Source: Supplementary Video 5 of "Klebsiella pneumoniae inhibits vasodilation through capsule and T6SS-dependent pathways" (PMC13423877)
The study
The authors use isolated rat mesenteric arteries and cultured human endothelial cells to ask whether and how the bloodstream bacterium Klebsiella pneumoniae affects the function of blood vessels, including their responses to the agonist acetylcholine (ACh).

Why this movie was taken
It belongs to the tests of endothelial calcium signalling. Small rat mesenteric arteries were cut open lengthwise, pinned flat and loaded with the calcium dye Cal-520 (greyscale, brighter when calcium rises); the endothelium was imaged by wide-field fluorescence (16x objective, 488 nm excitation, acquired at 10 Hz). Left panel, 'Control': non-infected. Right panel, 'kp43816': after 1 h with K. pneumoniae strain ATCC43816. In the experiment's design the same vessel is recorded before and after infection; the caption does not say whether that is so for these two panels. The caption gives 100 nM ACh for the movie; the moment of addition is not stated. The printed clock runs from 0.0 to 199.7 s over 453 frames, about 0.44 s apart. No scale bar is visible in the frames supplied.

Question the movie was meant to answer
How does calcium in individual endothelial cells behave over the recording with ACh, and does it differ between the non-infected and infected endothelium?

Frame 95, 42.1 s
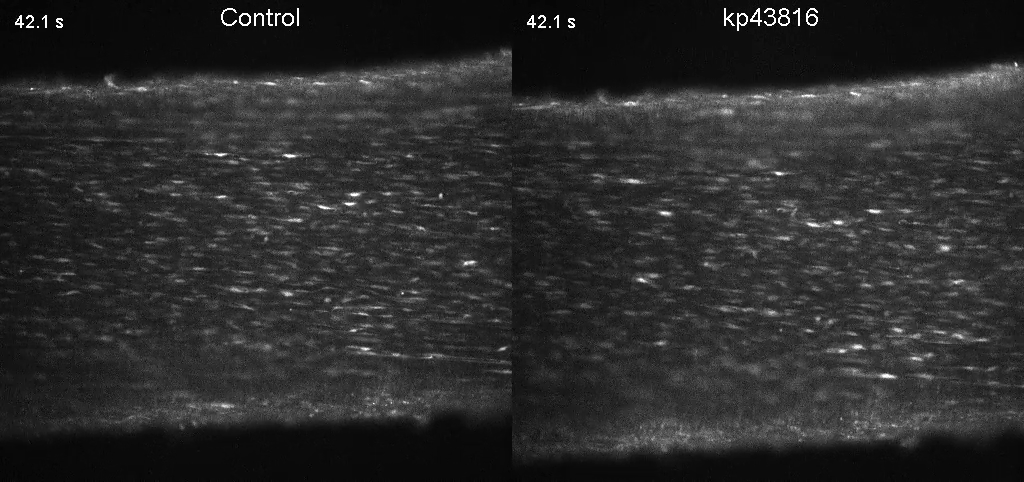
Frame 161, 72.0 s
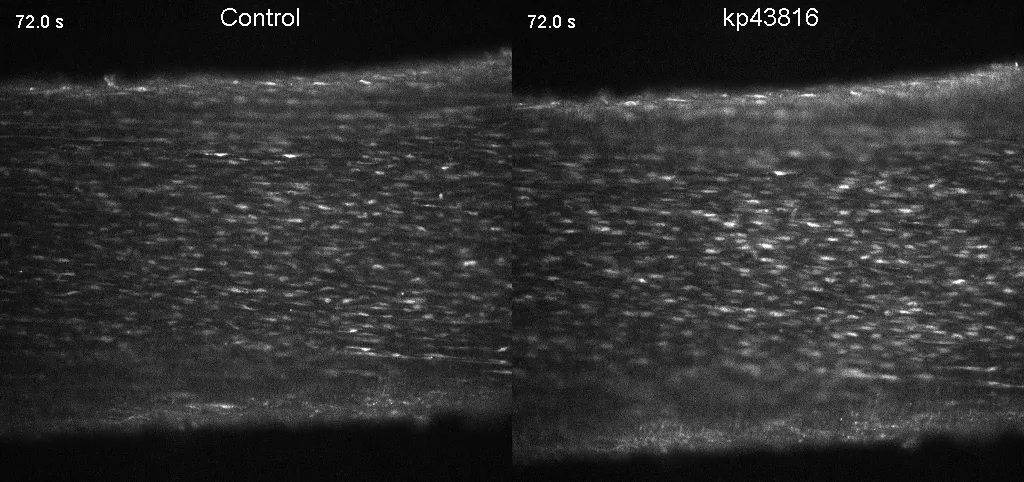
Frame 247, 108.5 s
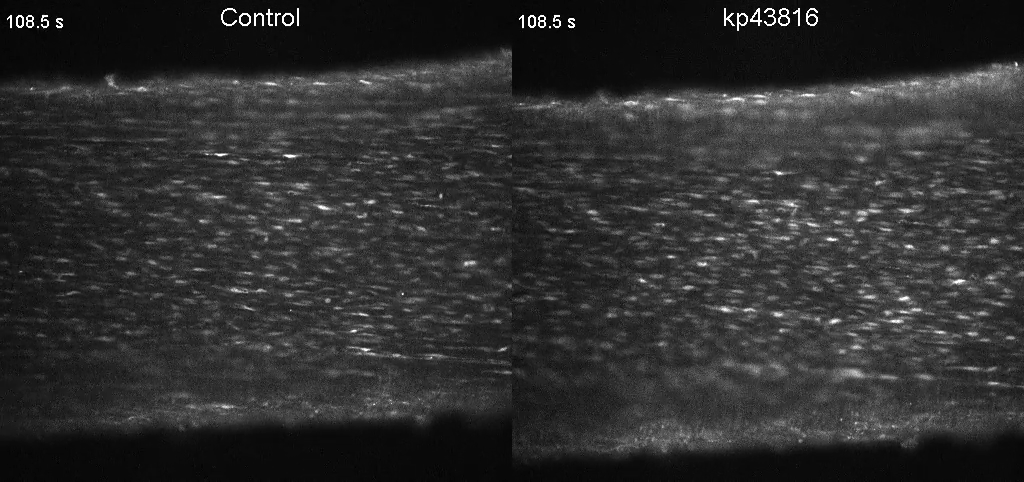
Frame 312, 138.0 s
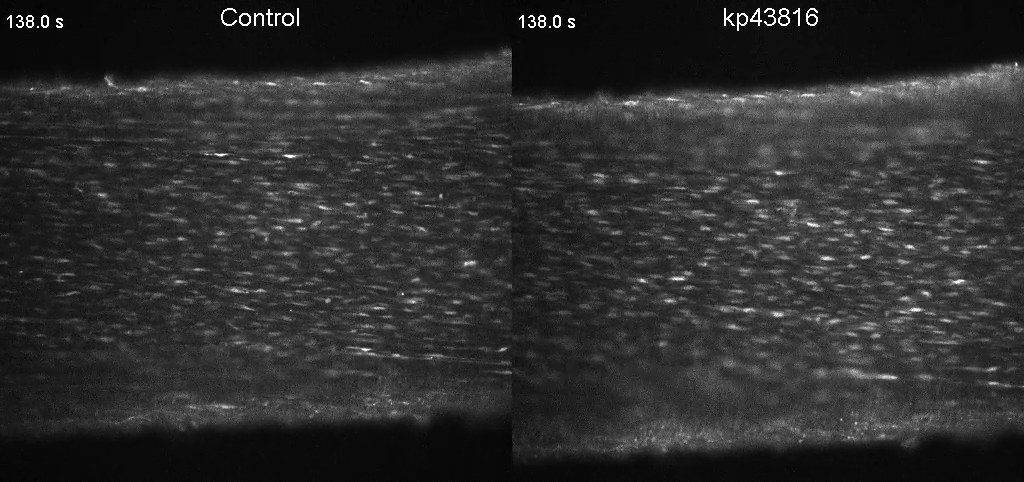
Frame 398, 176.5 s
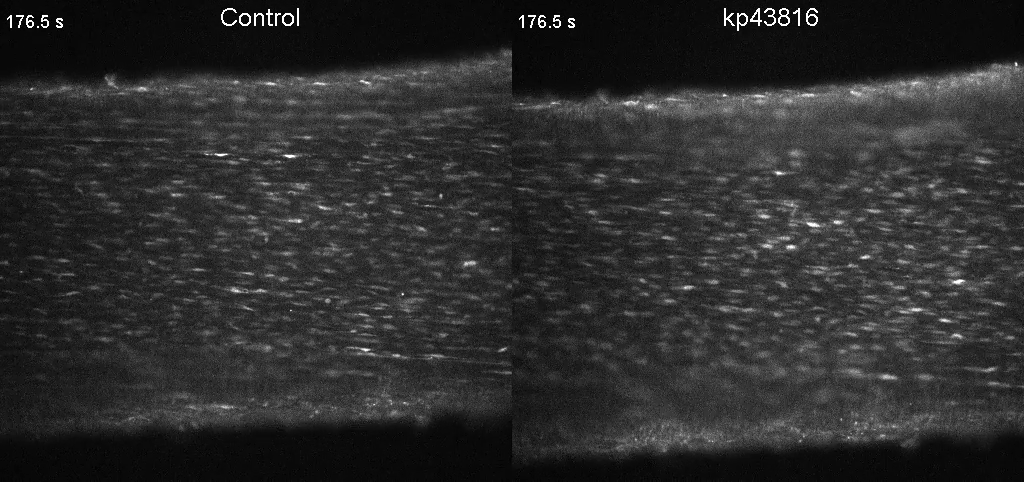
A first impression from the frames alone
Infected endothelium answers ACh with a larger calcium response than the same cells did before infection. After onset the infected sheet shows many more and brighter pulsing cells than the matched control sheet, and the difference lasts to the end. My earlier measurements put recruitment at about three quarters of some 500 matched cells against about half, with peaks about twice as large. A bacterium that impairs ACh dilation would be expected to blunt this signal. A bigger calcium signal alongside lost dilation would mean calcium is uncoupled from its effectors: eNOS, SK/IK channels, NO bioavailability or smooth muscle. It could also be compensatory, for example if lost NO feedback or altered membrane potential increases IP3 signalling or calcium entry. Resting brightness is nearly matched, so any priming stays hidden until the agonist arrives. Order effects, prior ACh and ACh dose remain alternatives.

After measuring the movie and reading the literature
Infected artery lining gives stronger calcium signals
In one artery filmed before and after an hour with Klebsiella, the same lining cells answer acetylcholine with larger and more frequent calcium pulses the second time; the paper already reports the larger signals, and no uninfected repeat that I could find shows that the bacteria are the cause.

The test that would show infection as the cause, a mock-infected vessel given the same two acetylcholine series, is missing. Methods mention mock infection, but I found no mock calcium data in Fig. 3 or Extended Data Fig. 3. What follows is one vessel, first before and then after infection.

Klebsiella abolishes the dilation that acetylcholine produces; the control movie dilates and the infected one does not. The calcium signal that should start dilation is nevertheless larger. The panels show the same endothelium. I chose 377 sites by resting brightness, so activity could not bias the choice. In 373 the peak was larger after infection. Blurring the control further gave 376. Subtracting the local surround, which removes shared glow, gave 333, so 44 sites do not gain under that strict test. Sites with repeated pulses rose from 137 to 306, with none lost. Among 107 sites pulsing repeatedly in both runs, the period shortened in 106, from 9.3 to 5.3 s, which display scaling cannot produce. Strong cells largely stayed strong (same-site rank correlation 0.75, neighbours 0.38). The difference lasted to the end.

The observation is confirmed but is the paper's own result. The text says single-cell and population amplitudes increased, citing this video, and Fig. 3e shows a rise in 6 of 6 vessels at 100 nM. The same figure narrows it: responsive cells and event number did not change significantly at 100 nM, and events fell at 3 uM. The recruitment and frequency gains here therefore describe this vessel, not the group. A reviewer called the average effect very subtle, and Extended Data Fig. 3b plots smaller 3 uM responses after infection.

Uncoupling of calcium from dilation is also the authors' reading, through changed eNOS phosphorylation and a fault at or below SK/IK channels. It is well supported that calcium is not the failing step, although calcium and dilation were measured in different preparations.

Cause is weaker. Every second run followed a series to 3 uM, a wash and an hour, without formal blinding or randomisation. In a similar preparation, 100 nM acetylcholine ten minutes apart was reproducible (PMC6891240), mild evidence against priming. Hydrogen peroxide lowered responses in that tissue, so mitochondrial ROS is not an easy mechanism; none was tested here.

Left as new is only a cell-by-cell description of a sensitivity-like shift in one vessel. The decisive test is mock-infected vessels scored by matched cell.

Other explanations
1. Order, prior ACh, dye or time in the bath: ~35%, untested. For: fixed design, no mock calcium data found. Against: 100 nM ACh repeated 10 min apart is reproducible in a similar preparation (PMC6891240), but that is without a 3 uM exposure or a 1 h wait.
2. Different effective ACh dose or delivery in this recording: ~15% as a contributor to the size, untested. For: looks like a higher dose; the field-mean rise here is about 3x, while the largest published 100 nM pair is about 1.5x by my reading, with a different metric. Against: onsets within a few seconds.
3. Display scaling, focus or shared glow: <3% as the whole effect. Gain-free periods change, resting levels match, extra blur of the control enlarges the difference. Surround subtraction lowers the count to 333 of 377 but not the direction.
4. Lost NO feedback or mitochondrial ROS raising calcium: untested. H2O2 weakly raises carbachol responses in HUVEC (PMC6388333) but suppresses ACh responses in intact rat mesenteric endothelium (PMC6891240).

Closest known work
Nearest: PMC13423877 (source, opened): same claim, same movie, six vessels. Left as new: only the cell-by-cell description (kept rank, shorter period) in one vessel, not seen in the parts I read.
PMC6891240 (opened at passages): same preparation type, dye and 100 nM ACh in paired runs; repeats reproducible, H2O2 lowers the response; no infection.
PMC6388333 (opened at passages): H2O2 raises 5-HT and weakly carbachol signals in HUVEC, not histamine; no infection.
PMC6341391 (opened at passages): mitochondrial control of IP3 calcium signals in intact endothelium; no infection seen.
PMC7538703, PMC4836367, PMC13024285: search openings only, not opened (obesity and endothelial heterogeneity; detector-cell clusters; ROS and pneumolysin calcium entry).

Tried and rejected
Repeated frames, drift, saturation; display gain and black level; selection bias, by choosing sites on rest; mismatched cells: same-site rho 0.75 vs neighbour 0.38; regional effect; sharpness and shared glow, by extra blur and surround subtraction at three thresholds (a first attempt, a check, returned no output). Searches for infection-enhanced agonist calcium signals and NO feedback found no closer match, within openly licensed titles and abstracts only.

